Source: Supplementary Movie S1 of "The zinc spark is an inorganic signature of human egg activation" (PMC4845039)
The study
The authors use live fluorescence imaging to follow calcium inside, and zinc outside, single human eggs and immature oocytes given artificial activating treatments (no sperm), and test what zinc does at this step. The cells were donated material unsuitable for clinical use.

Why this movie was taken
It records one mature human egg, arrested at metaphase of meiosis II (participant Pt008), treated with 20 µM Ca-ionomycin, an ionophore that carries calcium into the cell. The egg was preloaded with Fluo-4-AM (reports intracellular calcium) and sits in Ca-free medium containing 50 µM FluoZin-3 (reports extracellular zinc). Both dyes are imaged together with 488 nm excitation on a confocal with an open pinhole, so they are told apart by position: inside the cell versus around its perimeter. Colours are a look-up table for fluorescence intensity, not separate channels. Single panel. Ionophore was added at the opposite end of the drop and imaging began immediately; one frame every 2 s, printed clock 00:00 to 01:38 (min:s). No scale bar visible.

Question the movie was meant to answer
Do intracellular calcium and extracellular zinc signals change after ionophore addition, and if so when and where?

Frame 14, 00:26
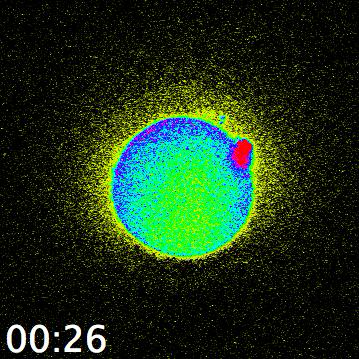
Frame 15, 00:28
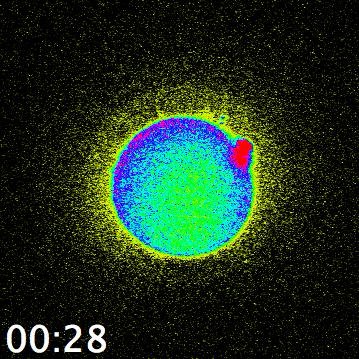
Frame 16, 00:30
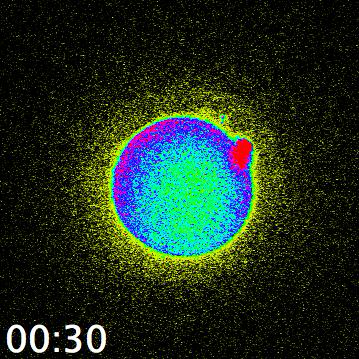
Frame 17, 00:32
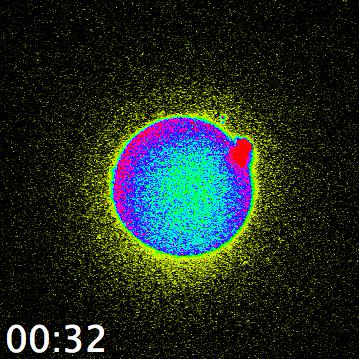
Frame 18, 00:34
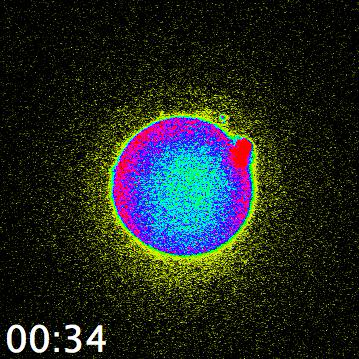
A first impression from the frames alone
Each stretch of surface gives a brief zinc burst that fades while calcium beneath it is still rising. FluoZin-3 outside the first side thins from about 00:26 while Fluo-4 under that membrane climbs until about 00:34. The far pole repeats the sequence: its cloud thins from 00:34 while its cortex gains until about 00:42. Zinc outside therefore does not follow the calcium level beneath it. A small ready pool of zinc-loaded vesicles, or a release trigger sensitive to calcium onset or rate of rise, would explain this. Dilution of a falling release rate contributes, so the exact end of release is unknown.

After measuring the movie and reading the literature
Egg's zinc burst ends before calcium peaks
In one artificially activated human egg, each of 12 stretches of surface released zinc in a burst of roughly 5 to 8 seconds that was fading while calcium just beneath it was still climbing; why the release stops is not known.

The test that would settle the cause, a second calcium pulse with labelled vesicles, is not in these data, and the offset between zinc and calcium can be measured in only one egg. Within that egg the first reader's observation holds in 12 of 12 sectors. Zinc outside each stretch peaks when cortical calcium is 35-61% of the way up. When the cloud has halved, 6-14 s later, calcium is at 85-98%. A band just inside the membrane keeps rising too, though the very edge mixes inside and outside signal and cannot be judged.

A thinning cloud could be diffusion alone. In still fluid, constant release never thins the near cloud. A diffusion fit gives local release of 4.7-8.4 s in 12 of 12 bins. The same code recovers simulated releases of 6, 20 and 40 s in proportion, so brevity is not built in. Release that follows calcium level fits badly, even when moved 18-20 s earlier.

The mechanism is less clear than I first thought. A calcium-driven pool that empties leaves 0.119 of the variance; a trigger rising steeply with rate of calcium rise leaves 0.124. The first reader offered both, and these data do not separate them or distinguish emptying from inactivation.

In the zinc-only movie, 2 of 2 mature eggs show a travelling burst and 1 of 1 immature oocyte shows none. Their bursts are longer, by eye about 10-20 s, and a little zinc remains at the end, so complete shut-off is not shown. Flow and crosstalk are small there.

The source paper plots the whole-egg offset in Fig. 1B, probably for this egg, while its text says zinc and calcium run in parallel. In Fig. 1D, another egg with a faster calcium rise, the two peak nearly together and zinc then falls sooner, so the lead is not general. Fig. 1E has one spark for many calcium transients, which suits a spent pool. Figs 2 and 3 were opened; Fig. 2 shows other immature oocytes that do spark.

Single sparks in mouse, a zinc wave in frog and fast and slow granule groups make brief self-limited release the ordinary expectation; mouse eggs with two to four sparks argue against full emptying every time. Two older papers could not be opened. What is left as new is the local timing and release duration in one human egg: real, modest, and with its cause untested.

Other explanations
1. Steep dependence on rate of calcium rise. For: residual falls from 0.227 (rate) to 0.162 (squared) and 0.124 (fourth power), with no shift, equal to the pool. Against: plain proportionality to rate fits worse and ends later than release. About 0.35.

2. An unresolved submembrane calcium domain that falls early. Against: the 62-69 px band rises until 38-44 s. For: the mixed 69-72 px edge band peaks at 32 s on the left and far sides, though it also contains the zinc cloud. Not excluded. About 0.1.

3. Diffusion away with release continuing unchanged. Rejected in the model by checks. A weak late release stays possible, since zinc remains 3-5 grey levels above baseline in the two zinc-only eggs.

4. Flow of medium. Checked only in S2, 2 of 2 eggs: right-left moment within 0.1, and the cloud stays centred towards the last-firing pole. Not measured in S1, but there each sector fades after its own onset. Under 0.05.

5. Dye crosstalk. In the 2 zinc-only eggs the inner disc gains about 6-7 grey levels at most against 57-81 in the near ring, and fades with the cloud; it cannot make a later inside peak.

6. Bleaching or clipping. No clipping in S2; bleaching would not be ordered by sector. Unlikely.

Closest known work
Nearest opened: PMC4845039 (source). Same event, whole-ring traces showing the offset without comment. What is left as new: the per-sector timing and release-duration estimate, in 1 egg.

PMC4796984 (opened): mouse; one ionophore gives one spark; 35 of 42 fertilised eggs gave one, 7 gave two to four. Zinc said to closely follow calcium. Differs: no sector timing. The 7 multi-spark eggs speak against complete emptying in every egg.

PMC12698087 (opened): mouse, separate dyes; single spark immediately after the first calcium rise. Differs: 4 s frames, no local comparison in the passages read.

PMC7423145 (opened): Xenopus; single zinc wave around the egg. Differs: no simultaneous calcium.

PMC6531442 (opened): mouse cortical granules of short, medium and long duration at the membrane, likened to fast and slow pools. Differs: no zinc or calcium timing.

PMC6310882 (opened): mouse granule release under strontium; no local calcium in the passages read.

PMC3228701 (abstract only): mammalian cortical granules are not renewed once released.

PMC4315321 and PMC3171527 could not be opened, so a related result there is not excluded.

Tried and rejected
- My earlier preference for a pool over rate sensing on fit alone (0.10 against 0.22): withdrawn. With matched freedom, rate to the fourth power gives 0.124 and the pool 0.119, both unshifted.
- Release following calcium level, even shifted 18-20 s earlier: residual 0.44-0.68, rejected.
- Relative rate of rise: 0.236 with a 4 s shift.
- Hue decoding outside the egg: nearly all lit pixels fall in one bin; brightness, -ln(1-V), used.
- Automatic outline in every frame: fails when the egg turns blue and red; fixed circle used.
- Thick-section diffusion model: slightly worse fit, similar D.
- Flow, crosstalk and clipping in S2: do not explain it.
- Sectors at 15 and 45 deg hold the polar body and a particle; model calcium was taken from the other side.

